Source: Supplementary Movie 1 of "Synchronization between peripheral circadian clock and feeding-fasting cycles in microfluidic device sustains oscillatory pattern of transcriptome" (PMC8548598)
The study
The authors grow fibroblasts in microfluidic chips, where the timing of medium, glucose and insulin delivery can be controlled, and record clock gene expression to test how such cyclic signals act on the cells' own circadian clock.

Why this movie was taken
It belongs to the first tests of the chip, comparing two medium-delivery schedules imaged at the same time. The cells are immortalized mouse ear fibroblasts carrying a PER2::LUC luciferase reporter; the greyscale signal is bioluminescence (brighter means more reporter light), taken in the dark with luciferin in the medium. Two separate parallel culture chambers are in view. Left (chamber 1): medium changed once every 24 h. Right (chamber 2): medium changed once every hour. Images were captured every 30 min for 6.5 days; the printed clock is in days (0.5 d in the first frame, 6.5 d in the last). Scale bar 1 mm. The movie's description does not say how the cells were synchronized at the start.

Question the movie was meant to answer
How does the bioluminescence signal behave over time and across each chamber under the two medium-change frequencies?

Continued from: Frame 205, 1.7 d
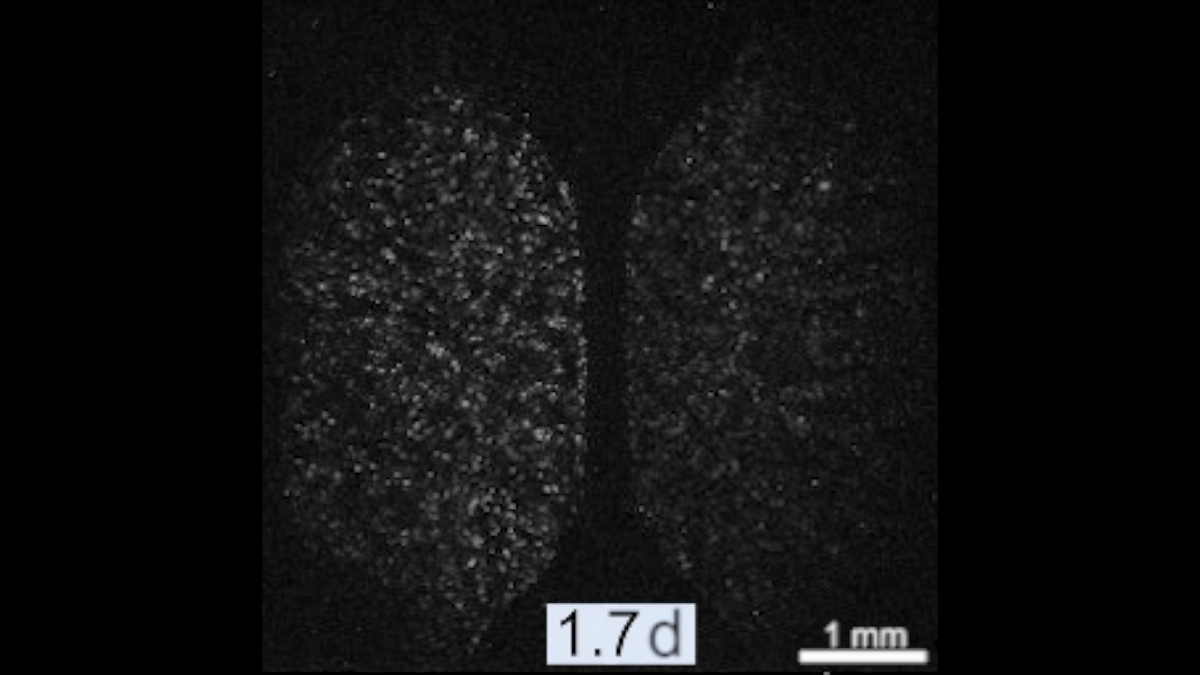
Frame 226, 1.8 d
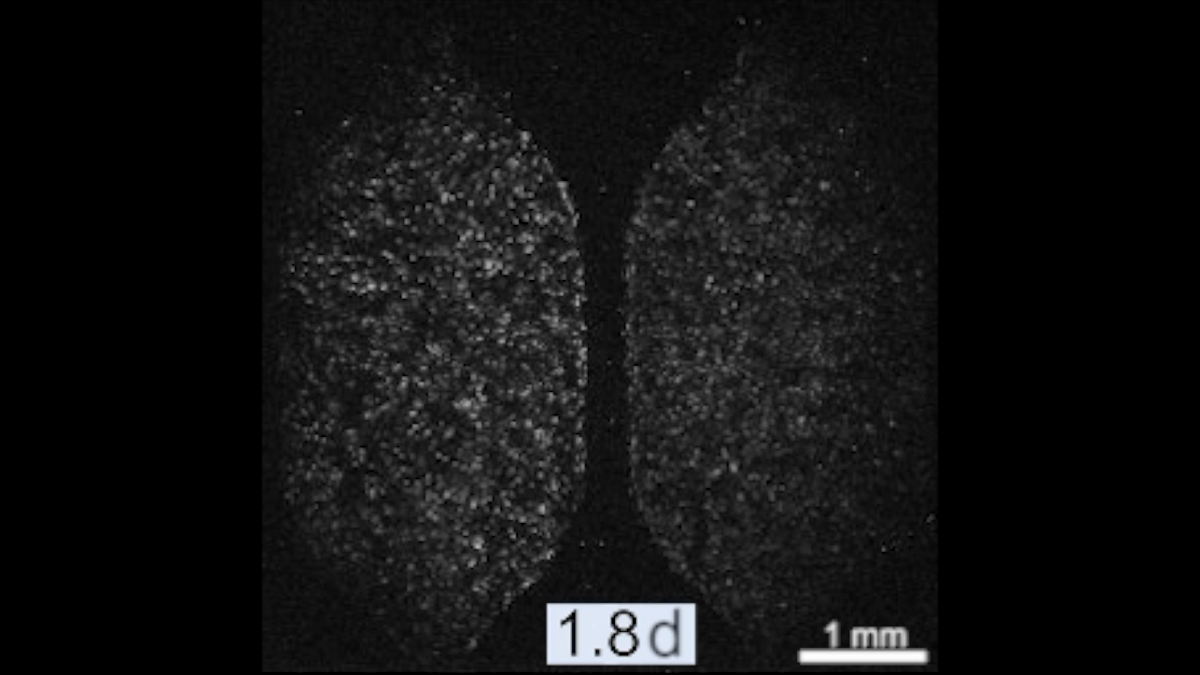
The fibroblasts in both chambers continue up their second rising limb. Over about three hours the hourly-fed cells gain half as much light again, as a faint, even glow through the middle and lower chamber and along the wall facing its neighbour. The gain comes mostly from many weakly glowing cells, as expected if Per transcription is resuming across a population in similar phase. These cells filled in the same way near 0.8 d, and that return one day later supports a period close to 24 h. With medium renewed every hour, the rhythm probably comes from the cells' own clocks.

The once-a-day population stays brighter and rises as well, by about a quarter and across nearly its whole chamber. Both populations are therefore climbing together, as they did a day earlier, so whatever started them in similar phase still shows. Its bright cells and dark gaps can be followed in place over these hours, so crawling is slow on this timescale and most of the change is in reporter level.

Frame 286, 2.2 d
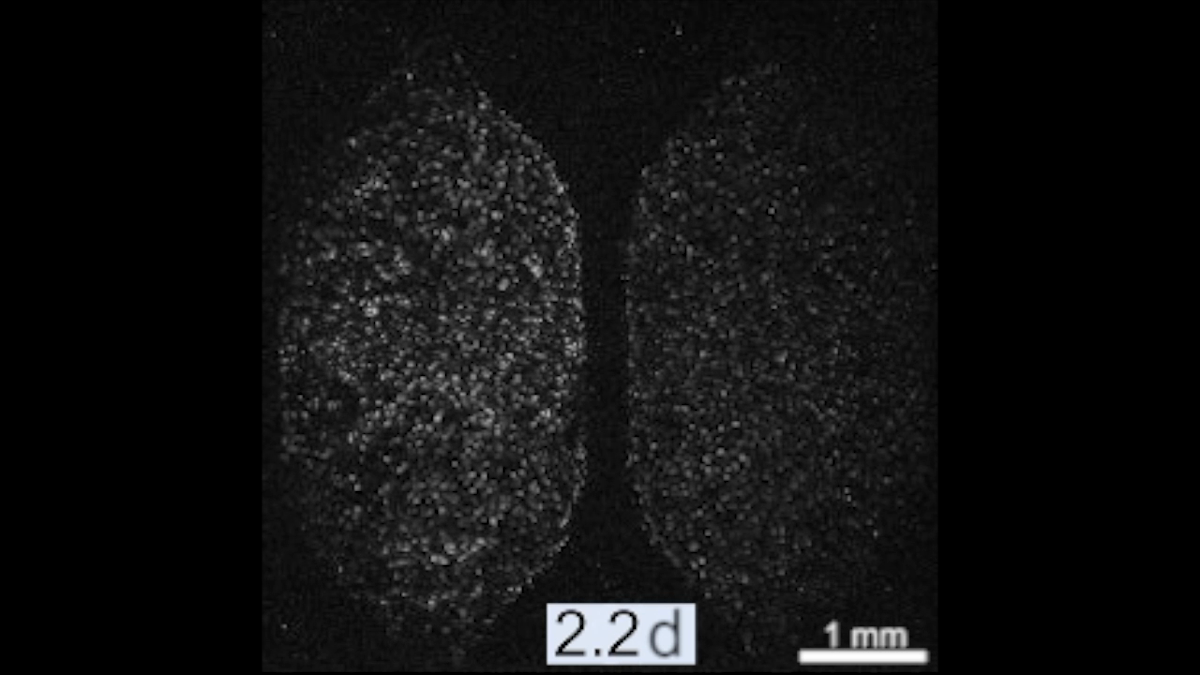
The hourly-fed fibroblasts complete a second PER2 peak and start down again. Their light rises to a broad, even glow around 1.9 to 2.0 d, then fades from about 2.1 d, leaving separate dim points by 2.2 d. A second shared turn from rise to fall makes one-off recovery from loading untenable as the main explanation: repression and PER2 loss are probably overtaking synthesis in many cells together. The peaks lie about 0.9 d apart, so the period is near one day and possibly slightly shorter. This peak reaches little more than half the light of the first.

The once-a-day population peaks at nearly the same time, near 2.0 d, and loses only about 15% by 2.2 d, so the gap between chambers reopens. The loss is not shared evenly: its central upper cells have dimmed by about a fifth since 1.8 d, while outer cells at mid-height have brightened by about a third and are only now near their peak. As in the first cycle, those outer clocks run a few hours later, which helps to blunt the chamber's swing.

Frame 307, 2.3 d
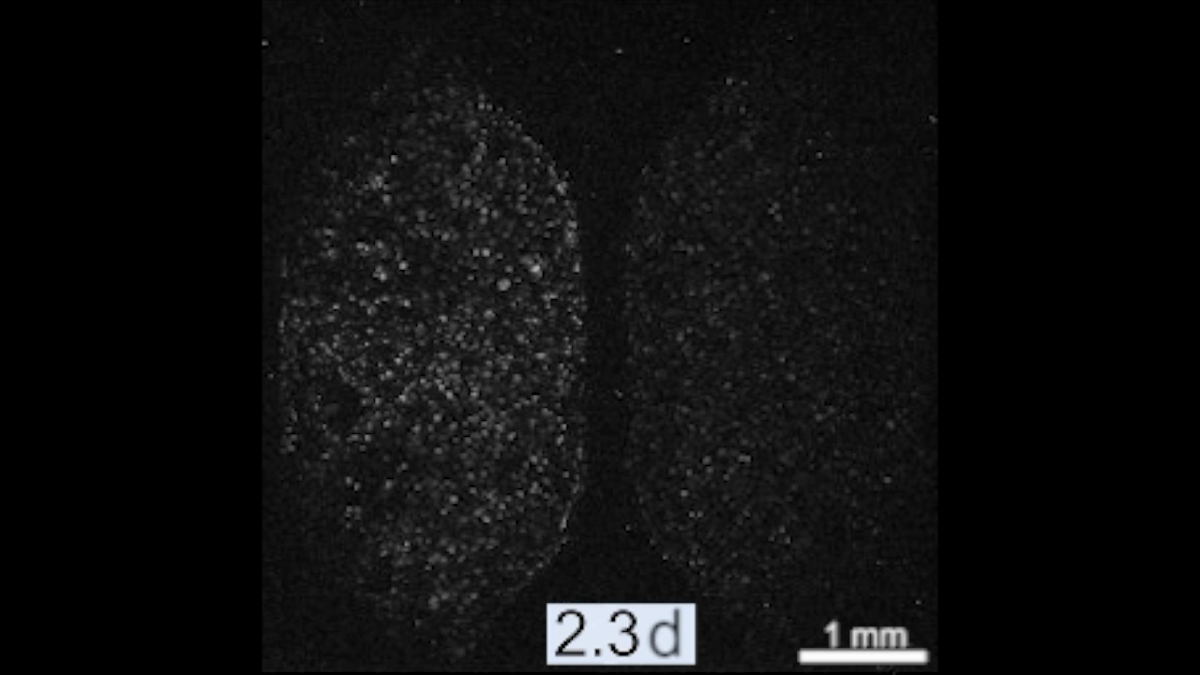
The once-a-day fibroblasts are now well down their falling limb. Over about three hours they lose more than a quarter of their light across the whole chamber, gradually and without a step, so PER2 loss is probably outpacing synthesis in most of these cells too. They also dimmed between 1.1 and 1.5 d, so a roughly daily rhythm is clear here, shallower than next door and at most about an hour later.

A few rounded bright cells or clusters near the inner wall hold their light and position while neighbours fade. Running out of luciferin should dim all cells, so it cannot be the whole explanation. One of them also shone at about 1.1 to 1.2 d and was dim at 1.6 to 1.8 d, so it is probably cycling where it sits, some hours behind the majority. With cells staying in place, the growing patchiness reflects unequal reporter loss more than crawling.

The hourly-fed fibroblasts sink further, nearly to background except for scattered points, approaching a trough about one day after the last. The simultaneous fall could include a shared detection change, but the persistent bright cells argue against that alone.

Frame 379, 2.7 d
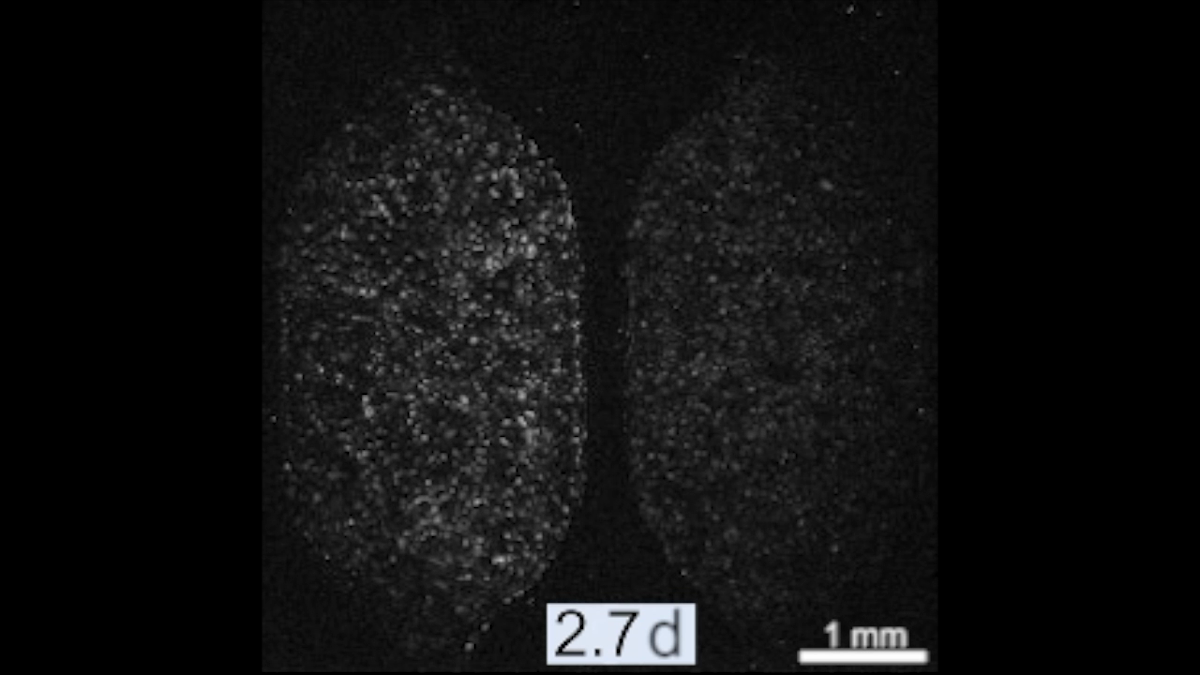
The hourly-fed fibroblasts pass their third low near 2.4 d and begin another broad rise, roughly doubling their light, so many cells are probably resuming PER2 synthesis together. With lows about a day apart and no daily feeding cue, this again points to their own clocks.

The once-a-day cells reach their low at nearly the same time, then gain about half as much PER2::LUC again, most clearly in a group near the upper inner wall. Some of that group was also bright near 0.7 and 1.8 d, always ahead of the majority's peak, so its cells probably run early. Around the low, the chamber's pattern of bright cells turns over gradually across several hours rather than in one step, so it gives no time for a medium renewal. The rise likewise shows no jump; clocks turning upward on their own explain it, though serum or insulin in fresh medium could add to it.

The rounded bright cell or cluster near the inner wall dims through this rise and remains faintly visible where it was. It is therefore probably falling through its own late cycle, not detaching.

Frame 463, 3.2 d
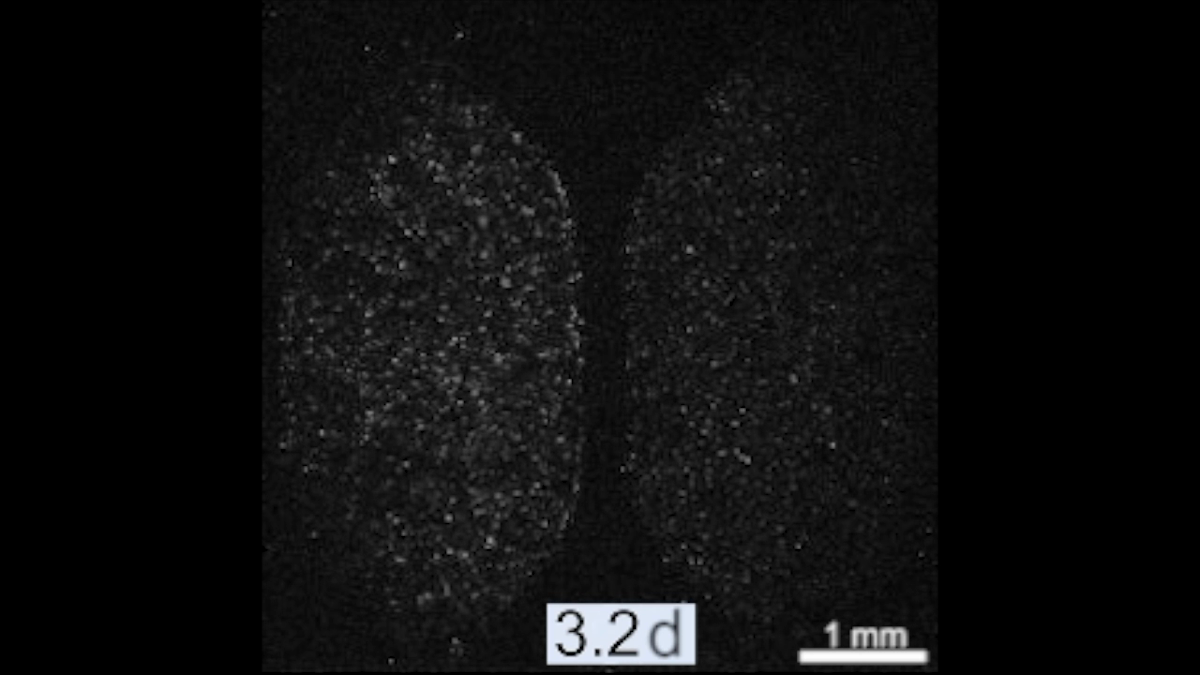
The hourly-fed fibroblasts complete a third PER2 peak: their light builds to a broad, even glow at about 2.9 to 3.0 d, then falls until mostly separate dim points remain at 3.2 d. With earlier peaks just before 1.1 d and near 1.9 to 2.0 d, three roughly daily peaks now occur without a daily feeding cue, so these clocks remain fairly well aligned, although each peak has been weaker than the last.

The once-a-day cells peak at about 2.9 d and then lose PER2::LUC across most of the chamber, including the bright group near the upper inner wall. They fell about an hour behind their neighbours in the first two cycles and now run about an hour ahead, so the two populations may be cycling at slightly different rates. No medium pulse is needed to explain so small a shift, and none can be timed here.

Outer cells at mid-height barely take part in this fall. One bright spot in the outer half peaks only near 3.1 d and then fades in place, so declining reporter, rather than cell loss, explains its dimming, and its clock is probably late.

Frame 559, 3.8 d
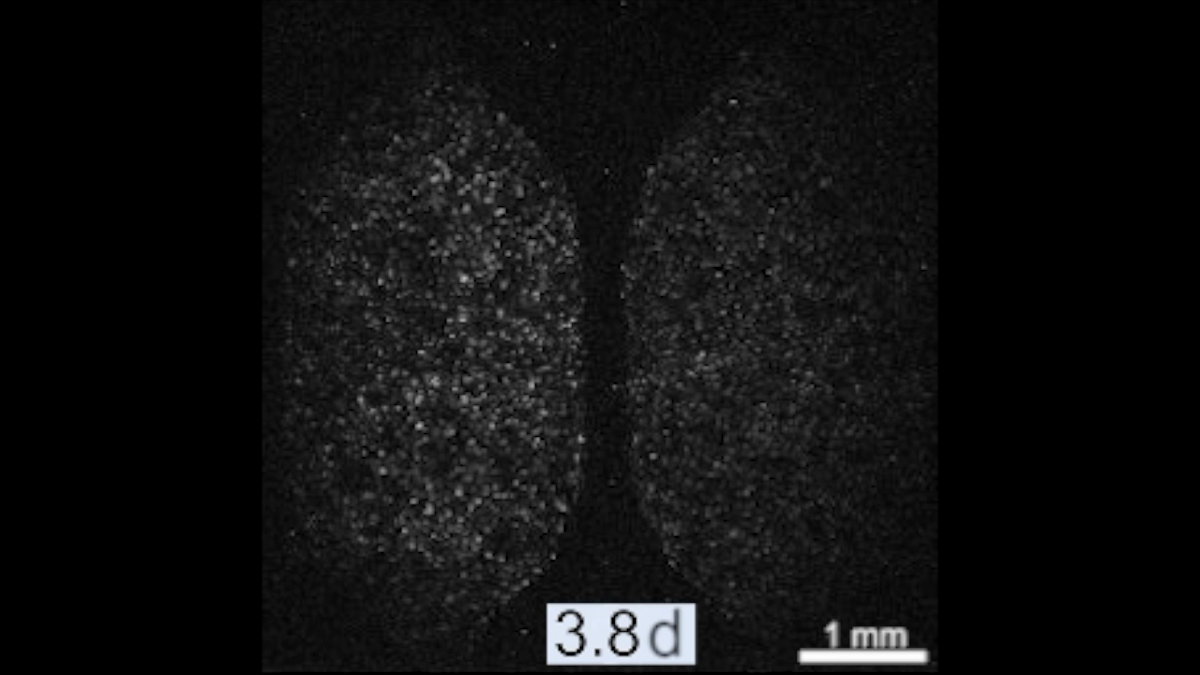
The fibroblasts in both chambers have turned from a low onto another PER2 rising limb. The hourly-fed cells sink almost to background near 3.4 d, stay faint at 3.5 d, then fill in gradually to a broad, weak glow by 3.8 d. With earlier lows near 0.5, 1.5 and 2.4 d, most of these clocks remain aligned after three cycles, each near one day, without a daily feeding cue.

The once-a-day cells dim less, reach their low near 3.4 d, and brighten clearly by 3.6 d, while their neighbours are only starting. They now lead by one to two hours, slightly more than at the previous peak. Their bright-cell pattern keeps changing slowly through the low and the rise, with no distinct step that could mark a medium renewal, so cells waxing and waning at different times explain it. Outer cells at mid-height scarcely share the gain, while the centre and inner wall brighten by about 40%. A lead that grows from cycle to cycle fits a slightly shorter period better than a phase fixed by daily medium.

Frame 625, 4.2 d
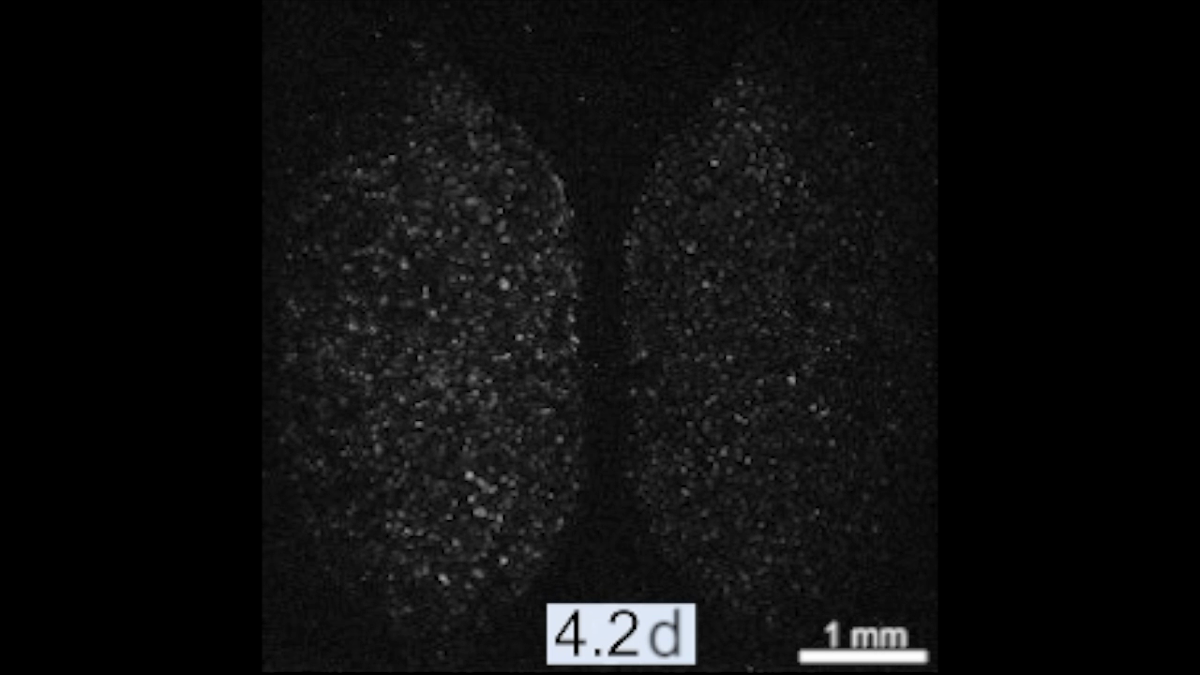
The fibroblasts in both chambers pass a fourth PER2 peak and enter the falling limb. The hourly-fed cells brighten slightly to a broad, even glow near 3.9 to 4.0 d, then fade by 4.2 d into sparse points over a faint background. Their four peaks lie roughly a day apart, so most of these clocks still keep similar phase without a daily feeding cue.

The once-a-day cells are brightest around 3.8 to 3.9 d and lose PER2::LUC across most of the chamber from about 4.0 d. They now lead their neighbours by about two hours. A lead that grows with each cycle looks like two populations running at slightly different periods, and is not what stable locking to a daily pulse would give.

Some of these cells depart from the majority: a small lower group stands out increasingly after 4.0 d, and a bright spot in the outer half peaks only near 4.2 d while the population dims. That spot also peaked late, near 3.1 d, in the previous cycle and in the same place, so it is probably a cell or cluster later in phase; the lower group may be similar, though local movement could contribute.

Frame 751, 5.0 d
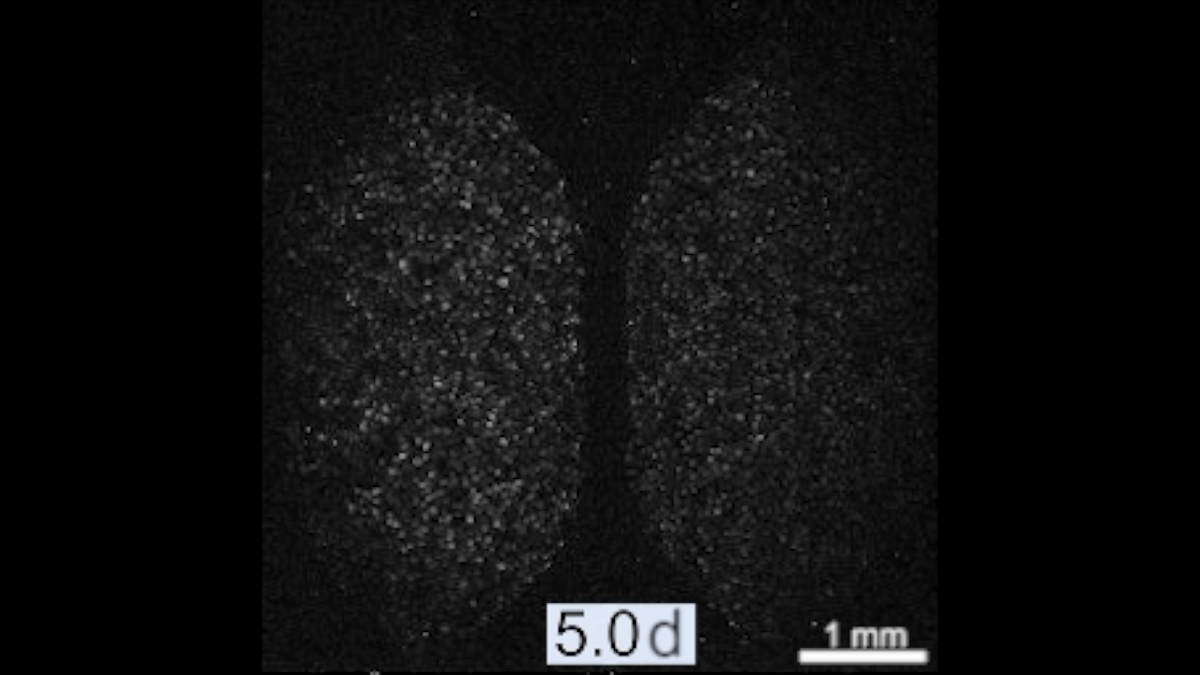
The fibroblasts in both chambers turn from a low into their fifth PER2 rise, and the once-a-day cells now clearly lead. They stop dimming near 4.3 to 4.4 d, still well above background, and already brighten at 4.5 d while the hourly-fed cells are at their deepest trough. They are brightest around 4.8 d and have slipped slightly by 5.0 d, when their neighbours have only just filled in to a broad glow. The lead is now between three and five hours, and the climb is strongest in the central upper and lower regions.

The lower bright group in the once-a-day chamber fades gradually from about 4.2 to 4.4 d, before the chamber turns upward, and light has returned at the same place by 5.0 d. One bright spot near the inner wall likewise dims by 4.6 d and returns in place. Both are probably cells or clusters cycling where they sit, on their own schedule. Neither their fading nor the slow climb marks a medium renewal, although serum or insulin in fresh medium could add to the rise.

The hourly-fed cells still keep lows about a day apart, so their own clocks remain fairly well aligned.

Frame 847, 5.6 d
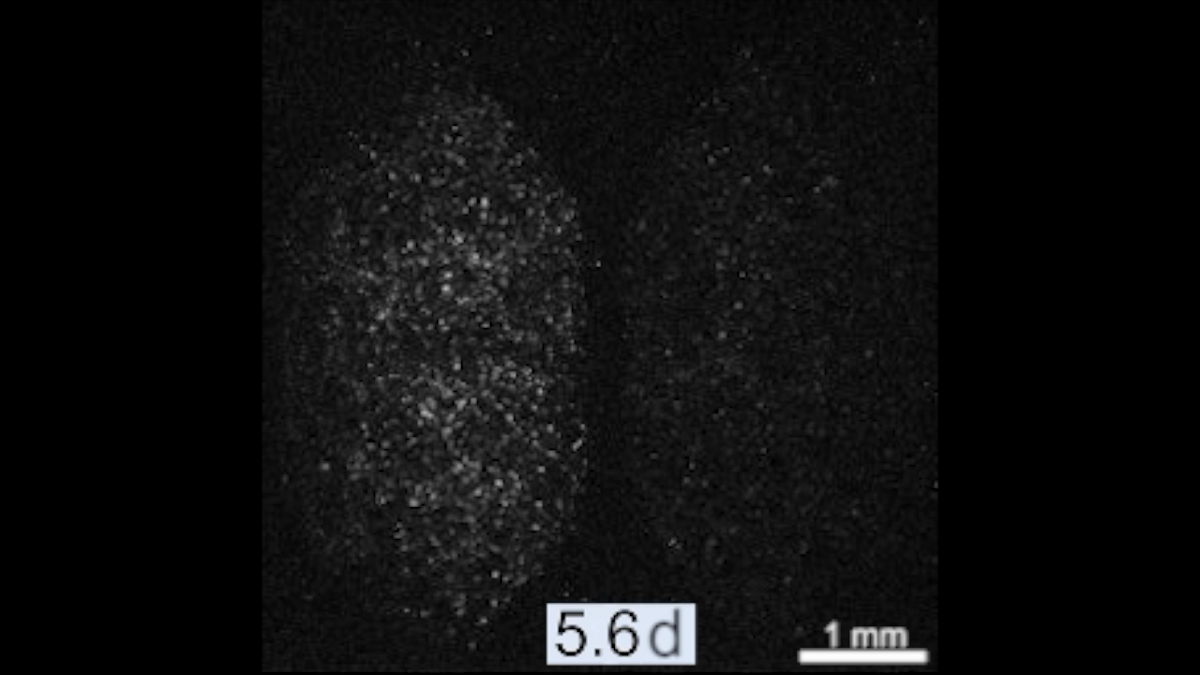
The two populations have now separated in phase. The once-a-day fibroblasts drift down to a shallow low near 5.2 to 5.3 d and are already regaining PER2::LUC by 5.4 d, while the hourly-fed cells, which peak near 5.0 d, are still falling. These opposite trends rule out a shared detection change as the main cause. By 5.6 d the once-a-day chamber's centre is bright, while its neighbours remain close to trough, with at most a hint of recovery. The once-a-day cells now lead by about five hours.

The climb is gradual, and several bright spots keep their places through the low. Cells moving from Per repression into renewed transcription on their own schedule probably explain this; a medium-induced burst should be steeper, and the renewal time is not marked.

The gain is uneven: cells in the central upper and lower regions brighten by about a third, but outer cells at mid-height, which peaked later, near 5.1 d, fade slightly. These outer cells have lagged since the first cycle, so a later phase explains them better than stress or detachment. The chamber's shallow swing is therefore partly a sum of regions out of step.

